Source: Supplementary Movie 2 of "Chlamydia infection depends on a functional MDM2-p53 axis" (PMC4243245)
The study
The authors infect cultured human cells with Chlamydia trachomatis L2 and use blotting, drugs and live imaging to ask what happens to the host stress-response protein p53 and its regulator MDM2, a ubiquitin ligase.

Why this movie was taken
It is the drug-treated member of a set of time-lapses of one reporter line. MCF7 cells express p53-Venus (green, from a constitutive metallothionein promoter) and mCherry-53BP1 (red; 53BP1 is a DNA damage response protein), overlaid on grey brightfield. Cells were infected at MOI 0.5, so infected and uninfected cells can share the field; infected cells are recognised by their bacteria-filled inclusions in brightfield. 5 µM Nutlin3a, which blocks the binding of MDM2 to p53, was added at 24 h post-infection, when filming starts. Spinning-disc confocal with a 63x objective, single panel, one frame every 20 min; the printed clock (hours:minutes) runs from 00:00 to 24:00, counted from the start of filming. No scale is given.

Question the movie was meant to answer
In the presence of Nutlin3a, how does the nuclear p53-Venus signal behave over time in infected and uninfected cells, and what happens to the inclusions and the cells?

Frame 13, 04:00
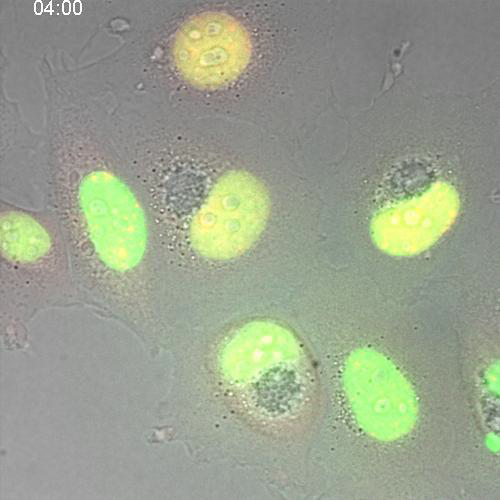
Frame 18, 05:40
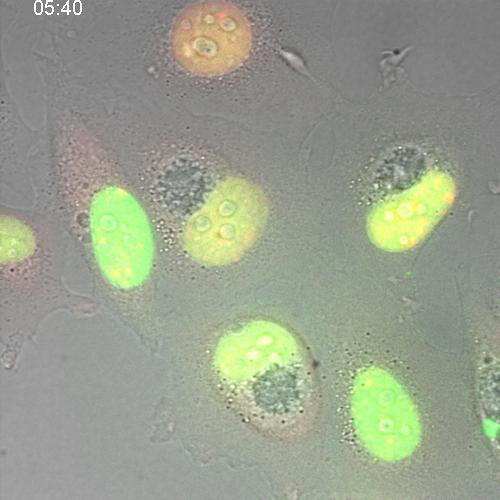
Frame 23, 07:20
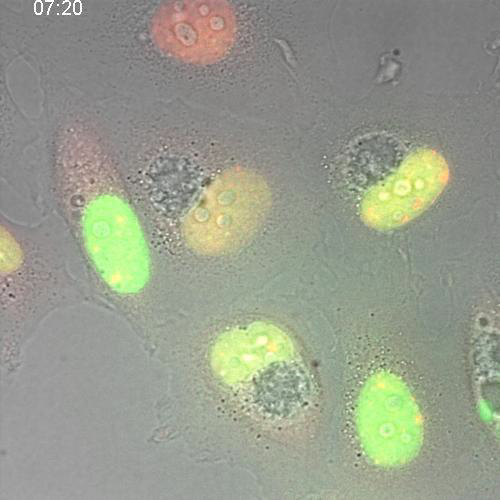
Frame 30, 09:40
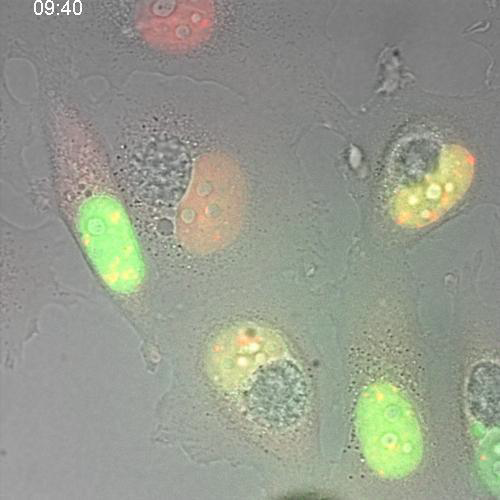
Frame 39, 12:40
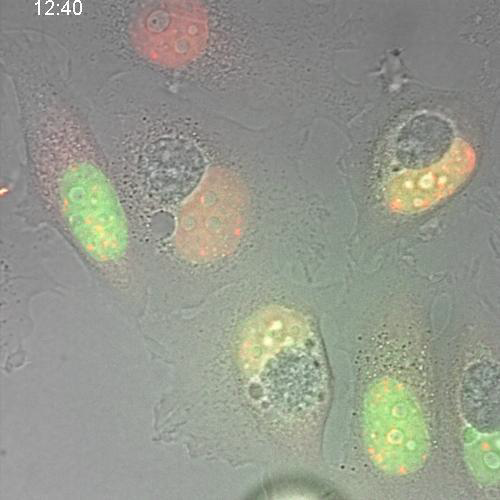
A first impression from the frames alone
P53 almost disappears and returns in the continued presence of Nutlin3a without visible infection. Seen: p53-Venus peaks by about 02:40, is nearly absent for hours, and recovers to a large part of its first peak by about 18:00, an interval of roughly 15 h between peaks. Known: p53 induces MDM2, and blocking the interaction should favour sustained p53. Inference: slow MDM2 feedback against a fixed or fading drug dose, or a synthesis pause from the reporter promoter. A return without fresh drug argues against simple drug exhaustion as the whole cause.

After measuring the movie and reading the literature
P53 pulses twice in one Nutlin-treated cell
In one cell without a visible bacterial inclusion, the tumour suppressor p53 rose, almost vanished and rose again although a drug meant to protect it from destruction had been added; two such pulses in a day are also common without the drug, and pulsing at low doses of this drug has already been published.

The cause cannot be tested here: no MDM2, drug level or mRNA was imaged, and only one Nutlin movie exists. What can be checked is the swing, and it is real. In the uppermost nucleus p53-Venus climbs from 16 to 87 by 02:20, stays below a tenth of that from 08:00 to 13:20, and returns to 57, or 66%, at 18:00. It is not a focus effect: brightfield stays sharp and green rises while red falls. The nucleus is cut by the image edge and partly out of plane late on, so the second height is approximate.

It is 1 of 3 inclusion-free nuclei. The other two hold a plateau to about 10 h and stay at about half until 19 h. Among three infected nuclei, one falls from 82 to 14 and recovers to 67 at 23:40. Infection is therefore neither needed for such a swing nor a bar to it.

Cells of this line pulse without drug. In Movie 1 the inclusion-free central cell peaks three times, first at the same 02:20; the paper plots it in Fig. 1c, and Fig. 1d shows that one or two pulses a day is the commonest drug-free class. An early rise is thus not proof of drug action. I first thought the fall slower in drug (half-time 1.05 against 0.53 h), but the drug-free cell's later falls also halve in about 1 h. Only the 15.7 h gap, against about 8 and 6 h, is longer: one cell against one, in a system whose basal pulses have no fixed period.

The fall below the starting level suggests, by inference, that MDM2 is destroying p53 again. Neighbours still at plateau argue against drug loss as the sole cause of the early fall. But the reader's argument that a return without fresh drug weakens exhaustion does not hold, since these cells pulse spontaneously without drug. A promoter pause has no evidence.

A 53BP1 spot brightens an hour before the steep second rise. It may mark triggering damage, but earlier foci in this cell, and foci in the infected cell, had no prompt pulse.

The paper says that uninfected cells here had a sustained signal. This cell is an exception, though Fig. 2c pools it as 1-2 pulses. PMC9004066 already reports pulsing at low Nutlin-3a dose in MCF7. The finding is real but of a known kind. Many uninfected cells, with drug refreshed at the trough and an MDM2 reporter, would decide the cause.

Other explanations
Probabilities overlap where noted.
1. Drug loss with time as the main cause: about 0.2 (part of the best reading, not separable from incomplete block). For: all six nuclei decline after an early high, at 50% times of 5.5, 7.1, 9.6, 11.4, 14.9 and 17.3 h. Against as sole cause of the top cell's fall: two inclusion-free neighbours stay at about 81-94 until about 10 h. It cannot be excluded for the second pulse, because drug-free cells pulse anyway.
2. The first rise owes something to handling, medium or light rather than Nutlin: about 0.3, not exclusive. For: the drug-free cell also rises from 24 to 96 by 02:20, and a drug-free infected cell jumps from 14 to about 29 and falls.
3. Drug-lengthened feedback cycle, the first reader's idea: about 0.3, tested only by one interval; the fall rate does not support it.
4. Reporter promoter pause: below 0.1. No stable control from that promoter. By inference, stopped synthesis with fully blocked degradation would not give a 1 h half-time.
5. Photodamage as the source of the 53BP1 spot and second pulse: about 0.15. The authors mention photodamage in infected Nutlin cells. Untested.
6. Unseen infection: about 0.1. No inclusion in frames 1-16, but part of the cell is later out of frame.
7. Refocusing, gain or wrong nucleus: below 0.03.

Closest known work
Nearest: PMC9004066 (opened, passages): p53-Venus single-cell imaging; low-dose Nutlin-3a triggers periodic pulsing in all five lines including MCF7. Same: drug, reporter, cell line, pulses in drug. Differs: no Chlamydia, no 53BP1; I did not see its exact low dose or intervals. Left as new: only a single 15.7 h interval with a 53BP1 spot, n = 1.
PMC4243245 (source, opened): Fig. 2c counts these cells as 1-2 pulses.
PMC5394551 (opened): MCF7 p53-Venus; basal isolated pulses without detectable period, about 5 h when strongly damaged. No Nutlin in the passages returned. It makes a long gap unremarkable.
PMC4263360 (opened): model; p53 under Nutlin oscillates and settles above baseline, or returns to pre-dose level after single doses.
PMC2913930 (opened): model; weaker MDM2 binding alone gives a modest p53 rise.
PMC6761572 (opened): pulses imposed by timed addition and removal of Nutlin-3.
PMC11965341 (opened): no match for Nutlin.

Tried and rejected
Refocusing, gain change, repeated frames and nucleus swap: rejected. My own claim of a slowed fall: withdrawn, because the drug-free cell's second and third falls are as slow. A first tracker gave no output; a global threshold lost nuclei joined by green haze, so a local Otsu mask with outlines checked by eye was used for the main movie, while Movie 1 numbers come from the global mask. Late values of the left nucleus (after about 20 h) are unusable. Registration on debris was unstable and not used. Drug loss alone: rejected for the early fall, open for the second pulse. Eight literature searches found no report of a 15-16 h interval; that absence is weak evidence.

